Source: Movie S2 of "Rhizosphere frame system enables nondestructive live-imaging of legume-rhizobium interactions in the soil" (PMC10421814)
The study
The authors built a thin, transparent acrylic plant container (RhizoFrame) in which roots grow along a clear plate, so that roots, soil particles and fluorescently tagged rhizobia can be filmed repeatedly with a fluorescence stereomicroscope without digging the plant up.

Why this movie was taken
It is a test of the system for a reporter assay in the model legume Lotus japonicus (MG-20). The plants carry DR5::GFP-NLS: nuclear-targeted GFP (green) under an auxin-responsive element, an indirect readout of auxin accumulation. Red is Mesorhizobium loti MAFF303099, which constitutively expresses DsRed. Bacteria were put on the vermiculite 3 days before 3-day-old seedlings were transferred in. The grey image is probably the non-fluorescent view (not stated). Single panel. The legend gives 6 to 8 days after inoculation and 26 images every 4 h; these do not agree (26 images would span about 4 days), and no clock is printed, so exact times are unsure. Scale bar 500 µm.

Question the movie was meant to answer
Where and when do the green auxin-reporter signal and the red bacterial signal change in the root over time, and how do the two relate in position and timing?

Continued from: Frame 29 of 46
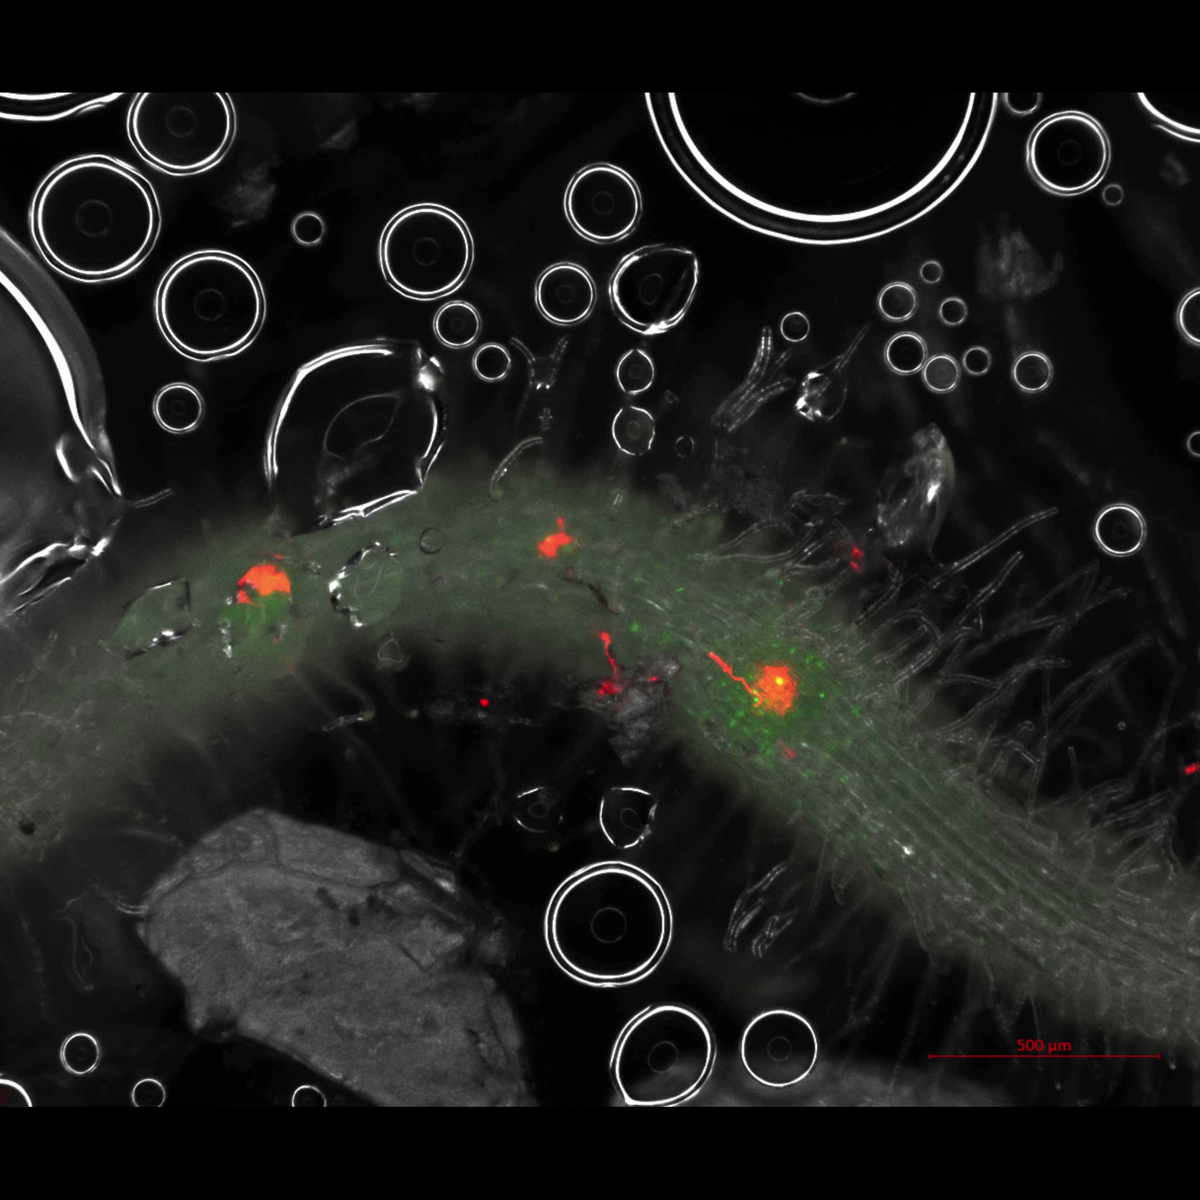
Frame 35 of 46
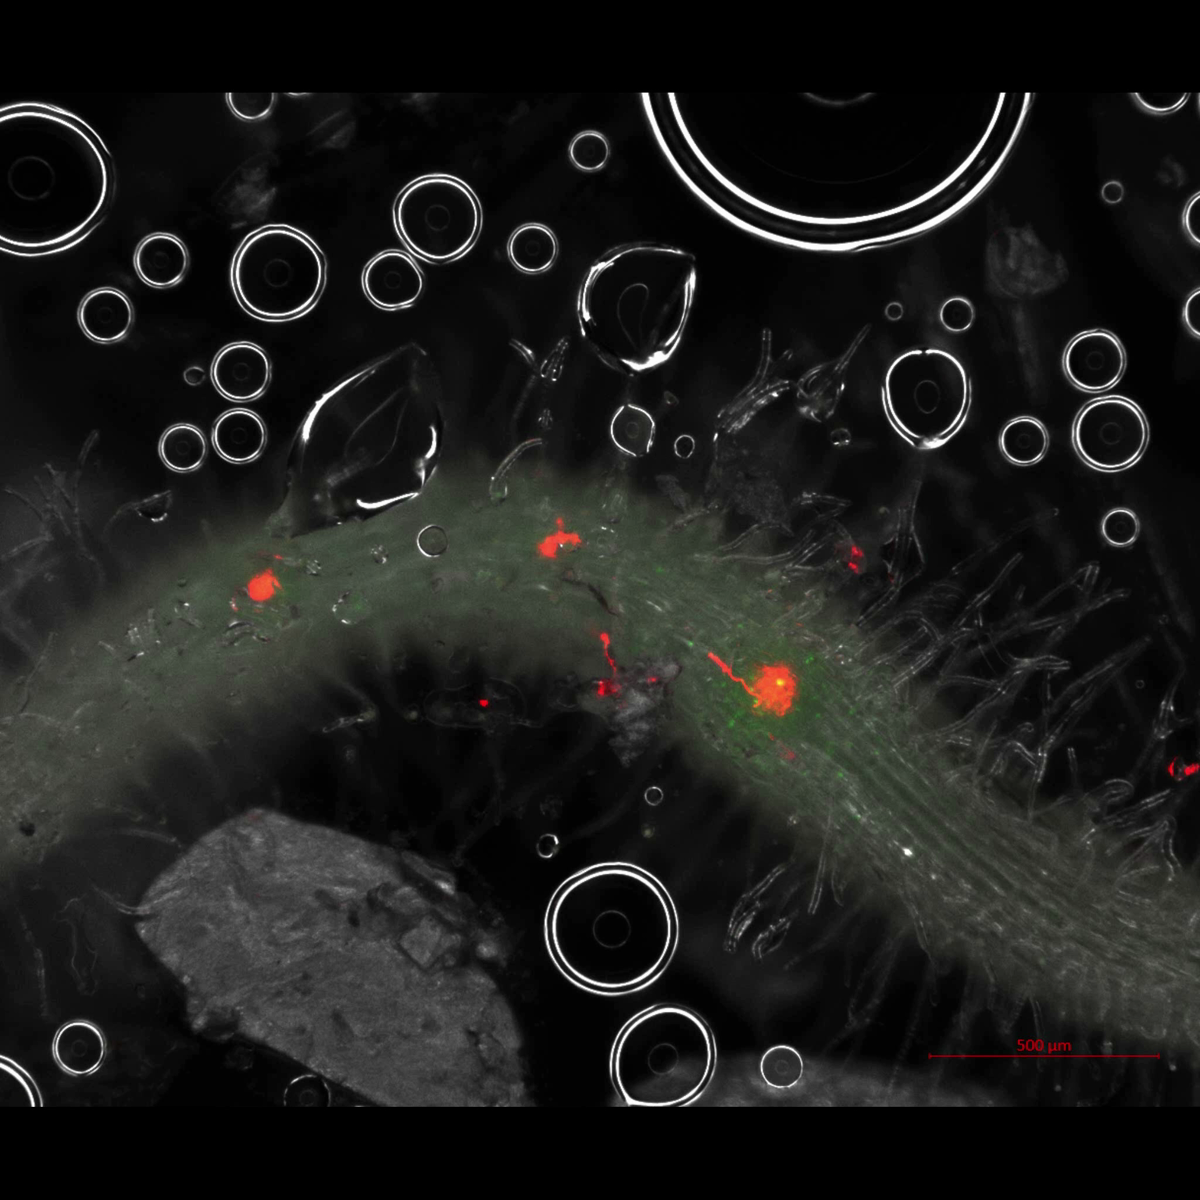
The infection has almost stopped growing and the host's auxin response has begun to ease. At the main site, the infection thread keeps its length and the DsRed cluster gains only about 4%, at just over 100 µm across, so bacterial growth there has slowed or is balanced. DR5 signal still surrounds them, but the halo has lost about a fifth of its brightness and shows fewer distinct nuclear spots. Some of this may be a slight focus change. The spots about 300 µm away, near the bacteria from the vermiculite, have become faint, so recruitment there is not supported.

Bacteria have also lengthened a separate short DsRed track on the flank away from the dense hairs. A faint streak has lain about 180 µm from the cluster since the start; a new, brighter segment now extends it toward the cluster, within the DR5 halo. It may be another infection thread converging on the same site.

Elsewhere, the third cluster's droplet has shrunk away, leaving compact DsRed about 65 µm across with little GFP-channel glow. It was about 30 µm at the start, so it has doubled in width, while the still larger size seen through water was probably optical. Neither this cluster nor the second site has a clear patch of DR5-positive nuclei, so sizeable bacterial clusters alone still do not predict auxin response.

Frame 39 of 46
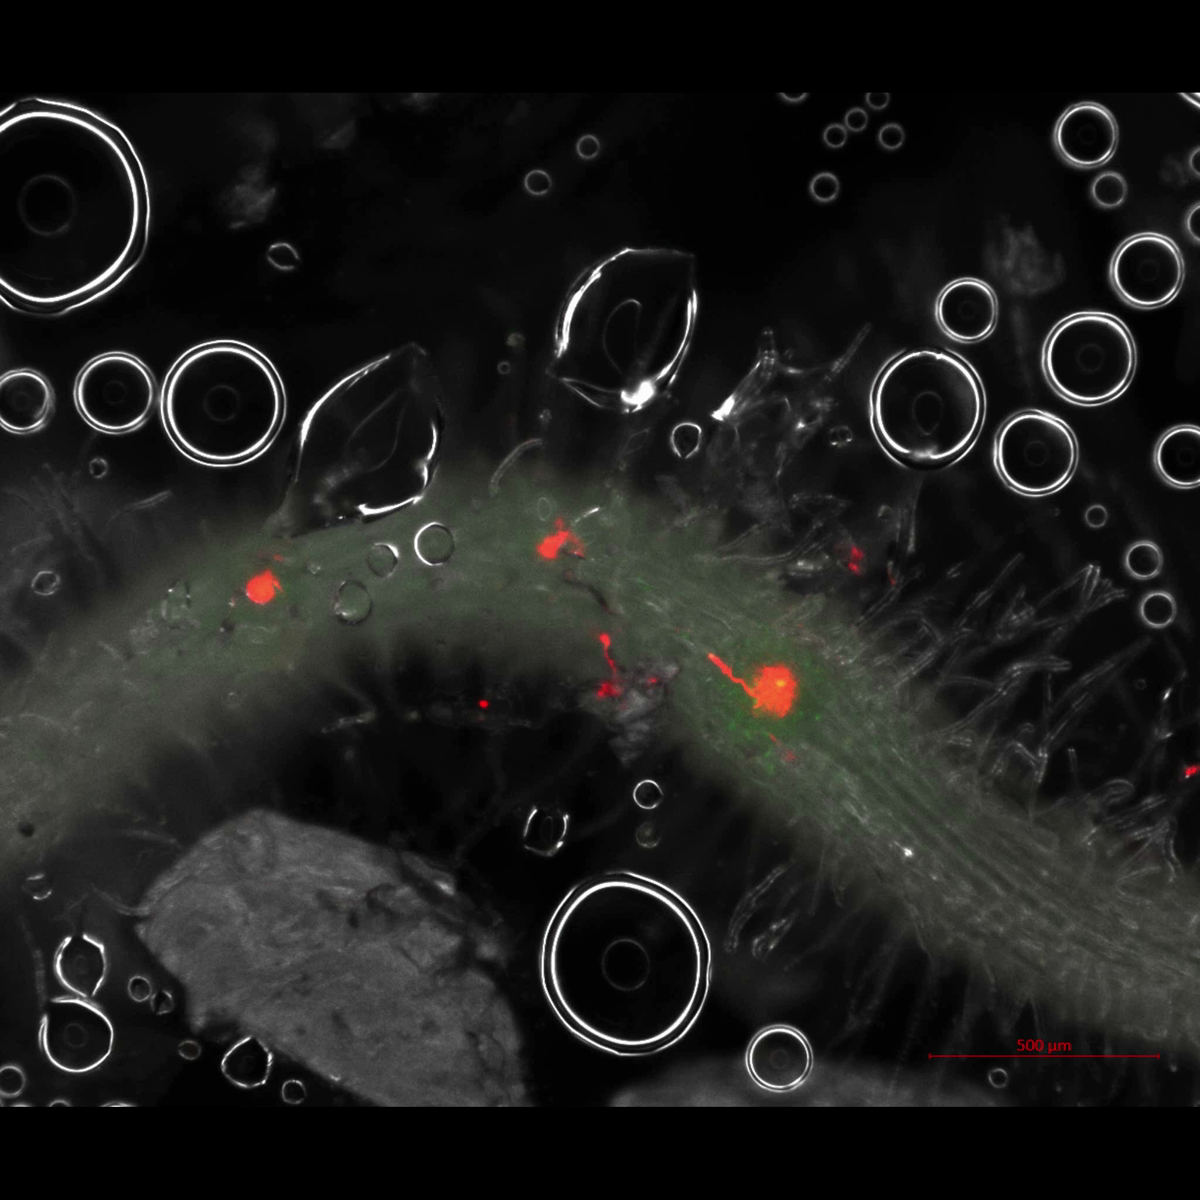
The infection and the auxin response now sit together in a near-steady state. The main bacterial cluster holds at just over 100 µm across, and the infection thread keeps its length. The GFP-bearing point inside the cluster looks weaker and more orange, but the whole image has softened, so this says little about maturing DsRed.

Host cells around the cluster still show DR5 signal, at the same overall strength as last time but as a smooth halo with few separate nuclei. The loss of distinct spots is therefore mostly defocus; a shift to deeper cortical cells, whose light scatters on the way out, is possible but not needed. The surface cells over the site have kept the spacing they reached earlier, about 13% more area than at the start, so the slight swelling neither grows nor relaxes. No nodule yet projects from the root's outline.

The two other large clusters on the root, and the bacterial line from the vermiculite, change little and gain no DR5 patch, even as the water around them changes. The newly lengthened DsRed streak beside the main site persists. Sustained auxin response therefore remains specific to the site with the main thread.

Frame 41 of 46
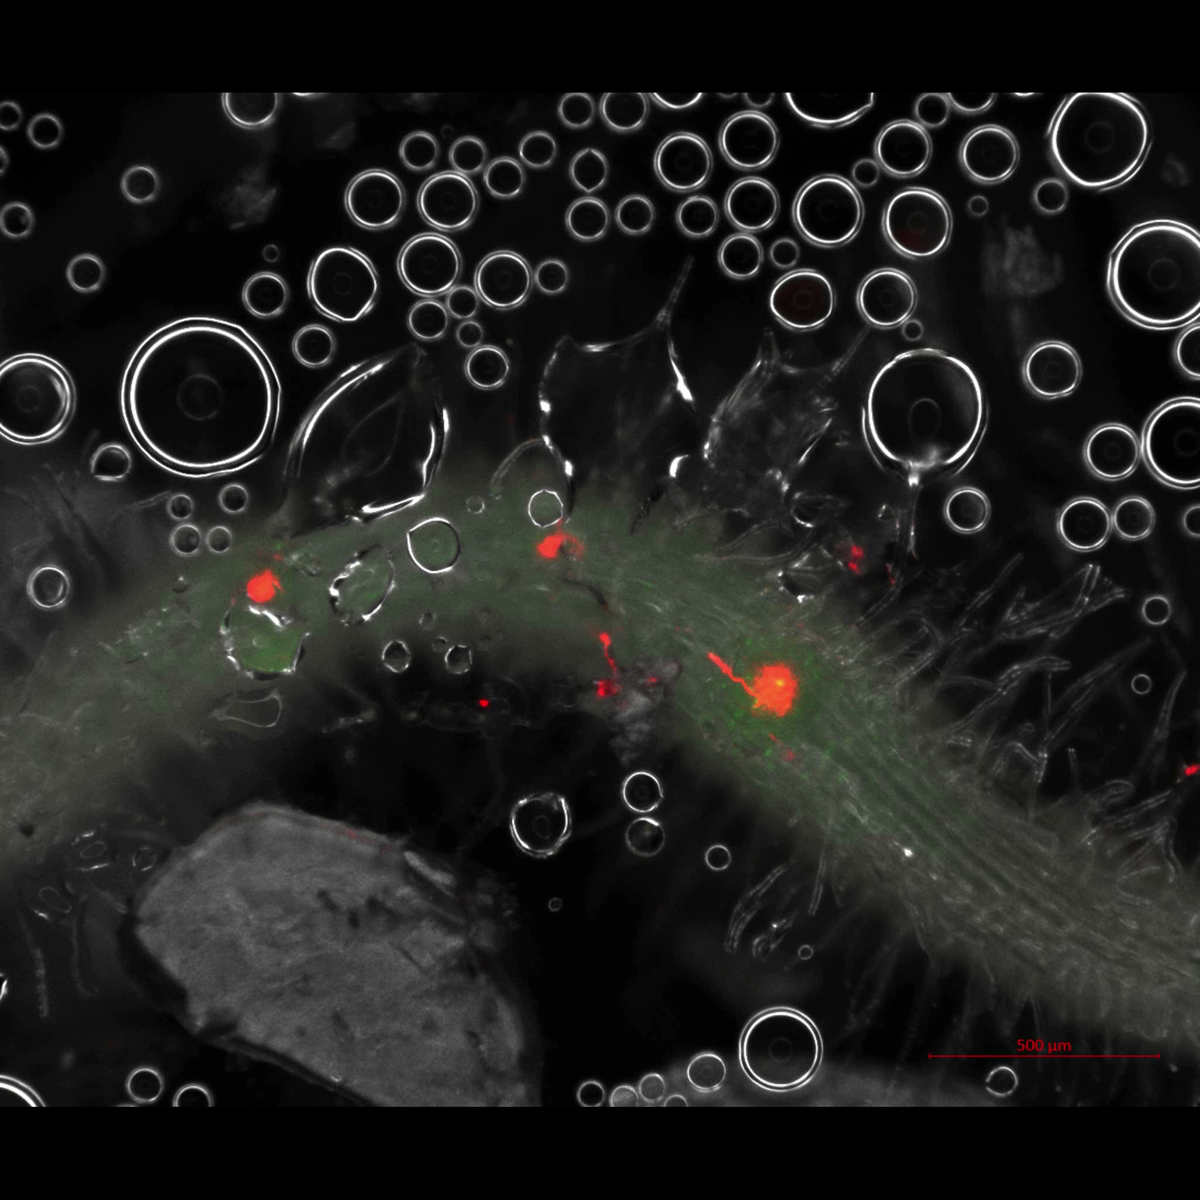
The infection and the host's auxin response hold steady while water condenses heavily around the root. At the main site, the bacterial cluster and infection thread keep their size, and the DR5 halo still surrounds them at unchanged brightness. The image is about as soft as before, so the slightly finer GFP texture in the halo cannot be read as new responding cells. The surface cells over the site keep the wider spacing they gained earlier, so the slight swelling is maintained but not advancing, and no nodule yet projects from the root.

Beside the compact cluster farther along the root, a new droplet glows in the GFP channel, but the light fills the droplet rather than marking nuclei. Its appearance with the water supports gathered root fluorescence over a new auxin response there.

Two new droplets beyond the root hairs carry a very faint DsRed tint. A few dispersed bacteria could cause it, but redirected light from the clusters is equally possible, so it is not evidence of spread.

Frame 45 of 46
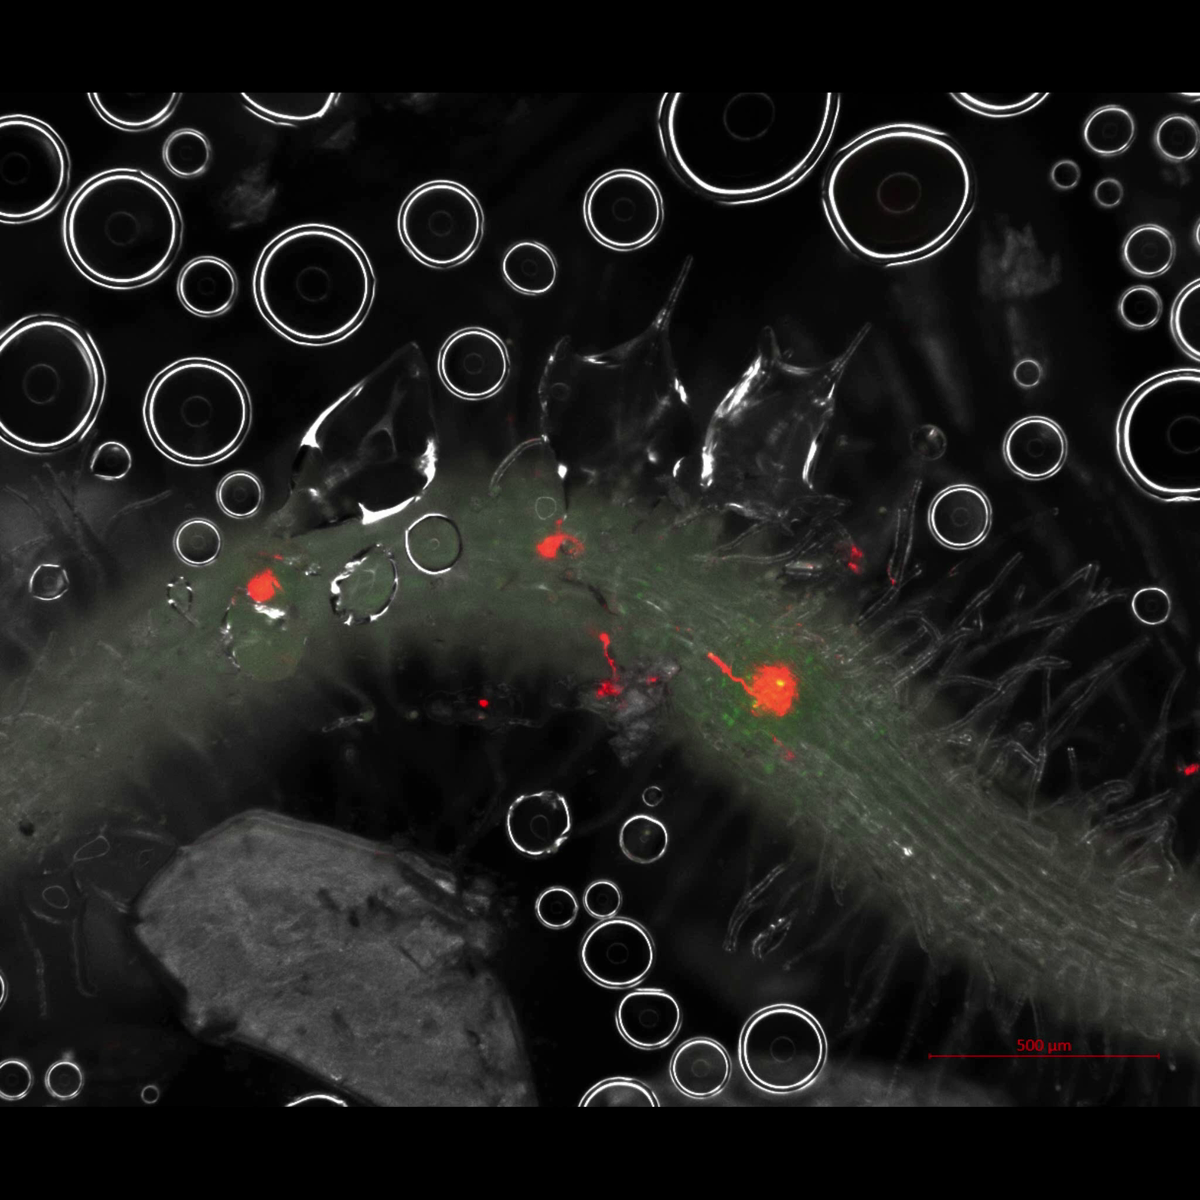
Host cells around the main infection are still responding to auxin, and separate GFP spots are visible again within the DR5 halo. They are clearest beside the infection thread's hooked end, on the flank away from the dense root hairs, with weaker ones along the root. They return as the image sharpens while the halo's overall brightness stays the same, so focus explains their absence better than a change in the cells.

The thread and DsRed cluster keep their size. The point inside the cluster again carries clearer GFP-channel signal, in the place where the brightest GFP spot lay at the start, so a lasting host nucleus beneath or within the bacteria is the likelier reading. The surface over the site remains about 13% larger in area than at the start, a small local swelling without a projecting nodule.

Near the compact cluster, the GFP-channel glow dims as its droplet's edge breaks up, supporting gathered root light. The faint DsRed tint beyond the hairs nearly disappears as droplets merge, so bacterial spread there remains unsupported. No other cluster gains a DR5 patch.

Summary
In this symbiosis, as known from other work, root hairs trap rhizobia, infection threads carry them inward, and local auxin response accompanies infection and cortical division. Exact times are unsure: the file holds 23 distinct images, each shown twice, so 4 h spacing would give about 88 h rather than the legend's 6 to 8 days.

A *Lotus* root already showed a DR5 patch about 200 µm across at the start (frame 1), with a DsRed track of about 180 µm, probably an infection thread, ending in a hook inside it. The thread brightened but never lengthened. Beside it, bacteria multiplied around the brightest GFP spot, from about 10 µm across (frame 1) to 42 µm (frame 13), 81 µm (frame 21) and 102 µm (frame 29), then nearly stopped.

The DR5 halo brightened and widened to frame 29, then eased by about a fifth by frame 35 and held to frame 45. Surface cells over the site moved apart by about 13% in area, mostly by frame 19, while the root farther along did not: a slight local swelling, without a projecting nodule. Two other clusters on the root grew to about 60 µm without a DR5 patch. Water droplets caused some apparent GFP and DsRed changes.

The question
The movie answers this partly. Position is the clearer part: the only persistent DR5 patch surrounds the main infection and extends beyond the visible bacteria (frames 1, 19, 21, 35 and 45), while the other bacterial clusters lack one (frames 19, 35 and 45). In timing, DR5 activity preceded nearly all bacterial accumulation there: the patch and the brightest GFP spot are present in frame 1, when the DsRed beside that spot is a speck. The halo then rose to over one and a half times its starting level while the bacteria increased (frames 15 to 29), and eased as they levelled off (frame 35). The brightest spot instead lost its GFP-dominated area as DsRed covered it (frames 9 to 19).

Which signal began first is not answered, because both are present in frame 1. Single images also leave bacterial depth and responding cell layer unresolved, and one site cannot establish a rule.

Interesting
1. The root surface over the DR5 patch expanded before most of the bacteria accumulated: about 12% in area by frame 19, when the cluster had less than half its final area. A primordium growing beneath, ahead of its colonisation, would do this. The expansion is fairly sure, its cause less so. Confocal sections with a cell-wall stain and a division marker would tell.

2. Bacteria multiplied beside a thread that never lengthened. It may have turned deeper or branched, or the cluster may be a separate microcolony; a second short DsRed track also extended toward the cluster by frame 35. The growth is sure, its location is not. Optical sections of the living root would separate these possibilities.

3. Two bacterial clusters grew severalfold without a DR5 patch, though each showed a brief GFP signal early on (frames 1 and 3). They may be surface colonies, or infections the host restrained. I am moderately sure of the difference, though weak DR5 could be hidden by haze or water. Repeated imaging with an early infection reporter such as a *NIN* promoter, and *nodC* mutant bacteria, would test this.

4. The cluster formed around one GFP spot that stayed near its centre to the end. An infected cell's nucleus would explain this better than immature DsRed, which should follow new growth. My confidence is moderate. Confocal imaging against a constitutive nuclear marker, plus plants without GFP inoculated with the same bacteria, would tell.

